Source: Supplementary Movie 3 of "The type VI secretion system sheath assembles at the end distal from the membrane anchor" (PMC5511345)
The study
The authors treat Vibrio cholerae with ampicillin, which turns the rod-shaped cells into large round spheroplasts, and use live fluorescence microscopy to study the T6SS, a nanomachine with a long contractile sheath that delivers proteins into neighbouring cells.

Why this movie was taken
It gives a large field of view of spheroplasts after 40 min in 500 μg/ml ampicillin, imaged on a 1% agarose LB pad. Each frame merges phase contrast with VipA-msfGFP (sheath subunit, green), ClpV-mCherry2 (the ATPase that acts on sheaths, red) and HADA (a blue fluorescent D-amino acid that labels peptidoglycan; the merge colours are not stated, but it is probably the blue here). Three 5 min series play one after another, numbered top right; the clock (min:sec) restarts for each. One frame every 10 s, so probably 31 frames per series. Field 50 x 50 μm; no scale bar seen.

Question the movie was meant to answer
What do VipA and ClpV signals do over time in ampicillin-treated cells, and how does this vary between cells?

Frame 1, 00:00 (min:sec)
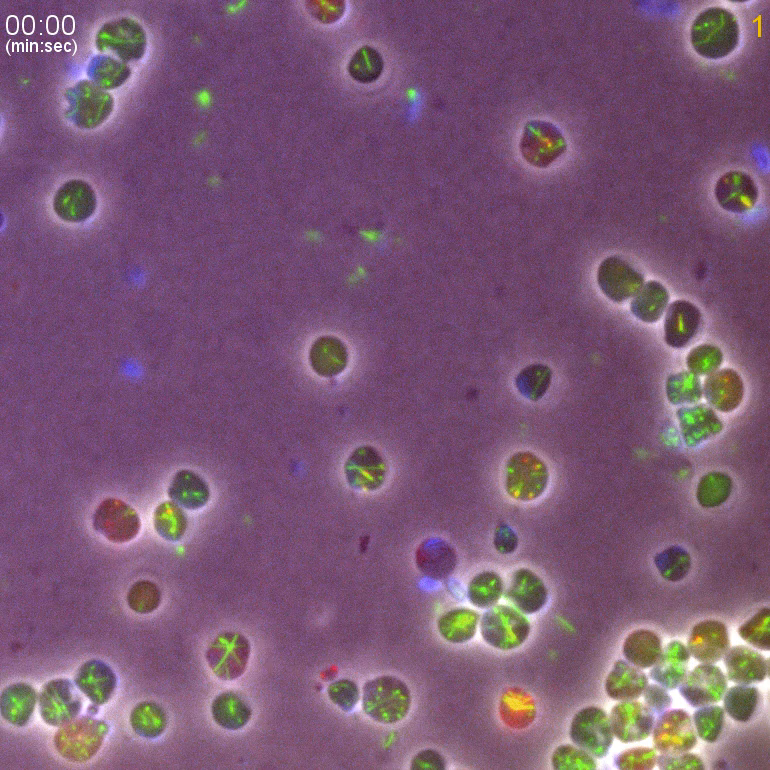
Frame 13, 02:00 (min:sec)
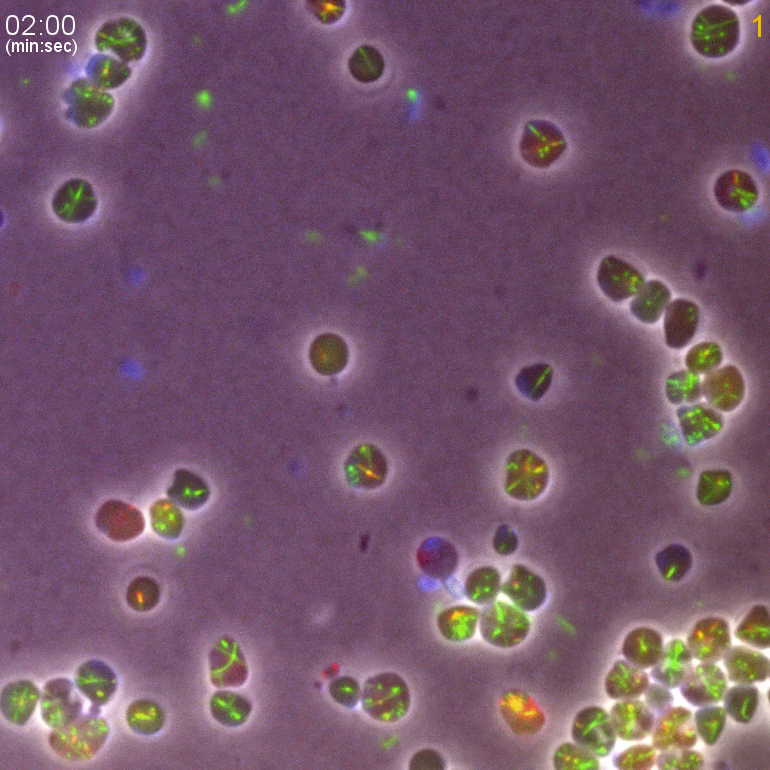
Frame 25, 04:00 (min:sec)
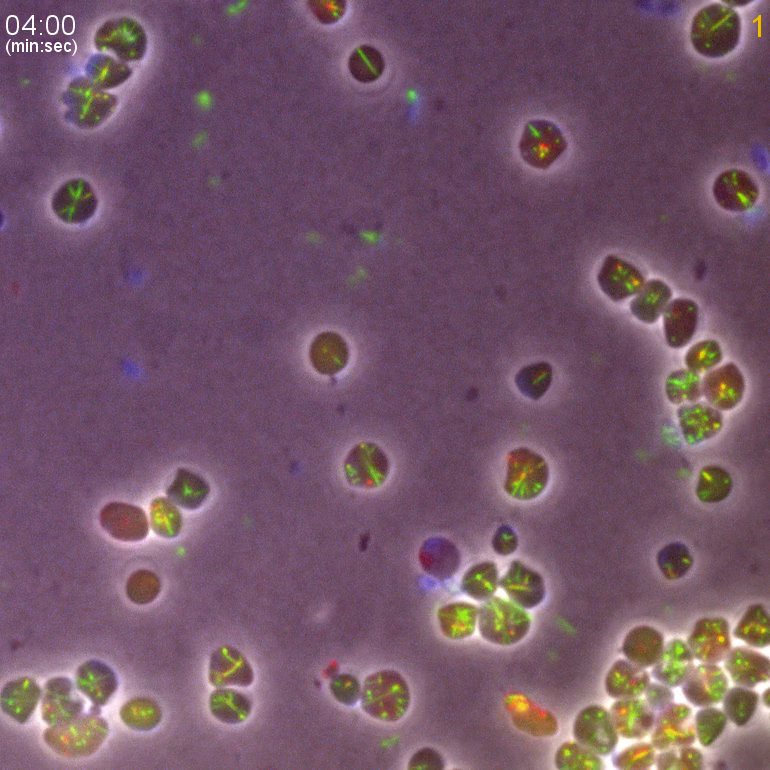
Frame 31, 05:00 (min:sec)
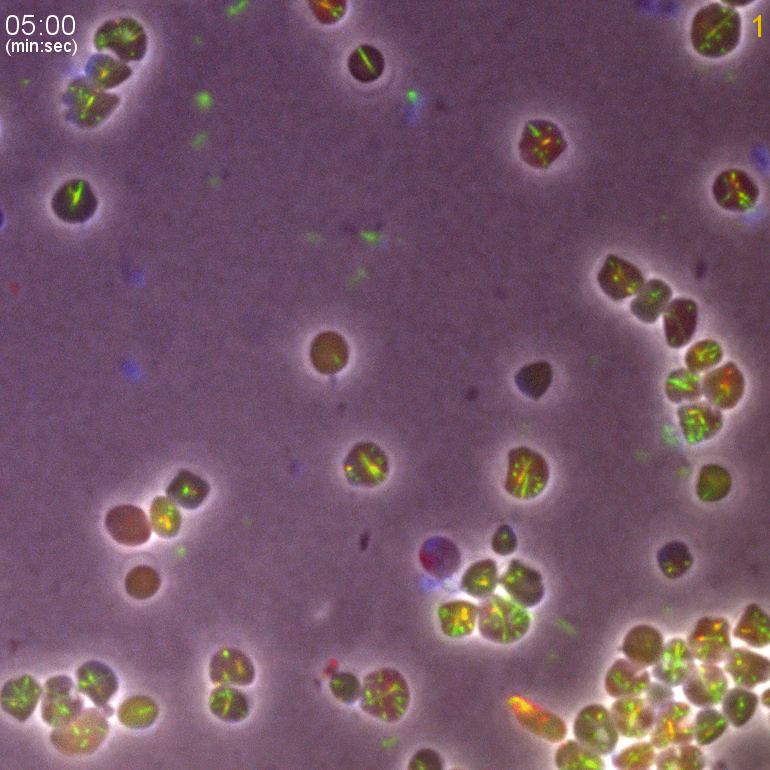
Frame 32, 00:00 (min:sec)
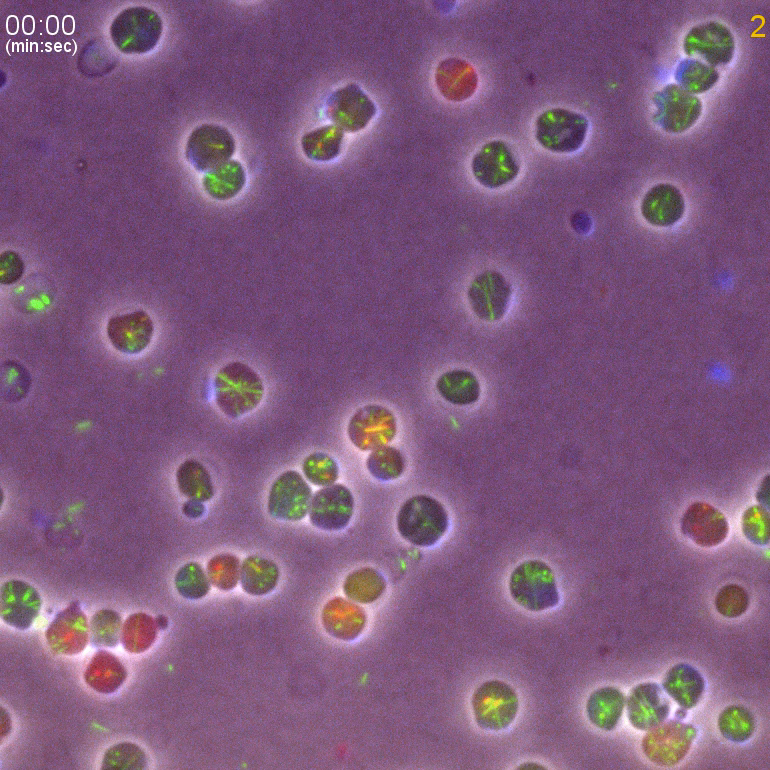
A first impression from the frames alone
A round spheroplast with an uncleared ClpV-coated VipA mass stretches into an elongated body within five minutes. Seen: the cell is nearly round at 00:00, oval by about 02:00 and clearly elongated and tilted by 04:00-05:00, while a bright mass carrying both markers persists inside. The ClpV-rich cell of the left trio also becomes more oval. Inference: a wall-weakened envelope should round up under turgor, so elongation suggests turgor loss, a local remaining wall constraint, L-form-like extrusion, or an internal sheath bundle bracing the cell. ClpV on a mass that is not cleared suggests jammed disassembly or low ATP.

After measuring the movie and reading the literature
One drug-rounded bacterium stretches towards a nearby cluster
One ampicillin-rounded cholera bacterium, 1 of 102 cell tracks, stretched from round to about three times longer than wide in five minutes while its front advanced towards a cluster; the cause is untested, and nothing measured ties it to the secretion-sheath clump inside it.

Ampicillin removes the wall that makes Vibrio cholerae a rod, and the cells become spheres that keep building and clearing type VI sheaths. In series 1 one sphere does not stay round: its aspect ratio rises from about 1.2 to 3.0 in five minutes. It is 1 of 102 tracks, the next largest rise being 0.29 against its 1.56. The first reader's main observation is right, for one cell. The cause is untested: no force, flow, adhesion or cell height can be measured here.

The stretch has a direction. The end holding the sheath mass moves 0.45 um; the opposite end advances 2.1 um and nearly reaches the cluster. The cell stays phase-dark, so it has not lysed.

'Uncleared' is half right. A spanning sheath contracts between frames 9 and 10, carries ClpV, and is gone by about frame 19. A blob with both markers persists at the rear and fades to about half. Extracellular spots gave conflicting bleaching controls, 0.41 and 0.87. Jammed disassembly or low ATP cannot be decided.

Internal bracing is unlikely but not excluded: this cell has the largest sheath mass of the tracks. Against bracing, none of 23 other sheath-rich tracks and none of 8 ClpV-rich tracks elongated comparably, and two thirds of the stretch follows loss of the spanning sheath. One Movie 4 spheroplast without a sheath mass went from 1.38 to 1.87, though a focus change was not excluded there.

The leading account, about 0.45, is passive deformation of a soft envelope under the pad. Three of four other fast-moving tracks in series 1 slid towards their neighbour, but the fourth went away, the general trend is not significant (p=0.06), and none of them stretched comparably. The trio cell went oval on approach and rounded on contact. Volume loss, about 0.27, is the main rival: estimated volume falls by nearly half from its peak, but that estimate assumes a round cross-section.

Series 1 and 2 are overlapping crops of one recording. The passages read do not discuss the event, yet Supplementary Fig. 1b shows what appears to be the same cell as a tilted oval. Deformation of wall-deficient E. coli under confinement and hours-long elongation of recovering V. cholerae spheroplasts are known. What remains is a single-cell curiosity with no demonstrated link to secretion. A membrane dye, volume imaging and time-lapse of vipB-null spheroplasts under the same pad would test it.

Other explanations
1. Turgor or volume loss letting the envelope collapse: ~0.27 as main cause, and a plausible contributor. For: revolution volume falls by nearly half from its peak at near-constant area; the interior gets slightly darker in phase (minimum 43.9 to 38.1); the Movie 4 cell becomes angular without a sheath mass or visible contact. Against: no detached outer membrane seen, a sheath contracts and clears meanwhile, cytoplasmic red falls (197 to 161, bleaching-confounded) where concentration would raise it. Needed test, cell height or volume: not possible here.
2. Residual stiff envelope patch at the sheath-bearing end, the rest extruding: ~0.13. For: one-sided shape, concave at frames 15-19, rear fixed. Against: no HADA excess, though HADA need not mark all remaining wall.
3. Active growth or L-form-like extrusion: ~0.06. Against: area flat after ~frame 9; published recovery takes hours.
4. Sheath bundle bracing or pushing: ~0.06. For: the target has the largest sheath mass (296 px; next 279) and among the highest ClpV (197; highest 204) of the tracks. Against: 0 of 23 other sheath-rich tracks (>=150 px) elongated comparably (-0.36 to +0.17), 0 of 8 ClpV-rich (>=150; -0.13 to +0.16), 0 of 2 rich in both (+0.04, -0.13); rho=0.03, p=0.78 and rho=0.14, p=0.15; two thirds of the AR rise follows loss of the spanning sheath; the blob sits at the rear. The decisive test, time-lapse of sheath-null cells, is not in these movies.
5. Segmentation, drift or focus artefact for the target: ~0.03.
Jammed disassembly or low ATP: cannot tell from a 10 s merged display.

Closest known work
Nearest opened: PMC7991099 (passages). Wall-deficient E. coli L-forms under a 0.7 um ceiling become amoeboid; mechanical stress and outer-membrane rigidity govern deformation. Same: confinement-dependent shape change of wall-deficient Gram-negative cells. Differs: E. coli, hours, growing L-forms, no sheath label.
PMC10602287 (passages): V. cholerae spheroplasts elongate and branch on pads after L-arabinose removal, through PBP2. Same species and sphere-to-elongated; differs: hours, active wall synthesis.
PMC5511345 (source, opened): apparently the same cell in Supplementary Fig. 1b; elongation not described in passages read.
Abstract only: PMC4401780 (V. cholerae spheres under beta-lactams), PMC10469335 (outer membrane in shape).
What is left as new: one V. cholerae cell going from round to AR 3 in five minutes towards neighbours. Not found in 5 searches, which is a limited search.

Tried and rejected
Drift, repeated frames and threshold dependence: rejected. Sheath load or ClpV predicting elongation: no correlation outside the target. Series 2 as an independent repeat of the trio cell: rejected, same recording. Field-wide attraction between cells: not significant (p=0.06), with 3 of 14 S1 movers going clearly away. Green loss as proof of disassembly: undecided, since extracellular spots disagree (0.41 and 0.87; an earlier patch measure 0.37 and 0.95, a check, used one very faint spot). Movie 1 scan: largest AR rise 0.69 in 5 min, in multi-cell clumps, uninformative. One script crashed after the overlap test and was rerun.

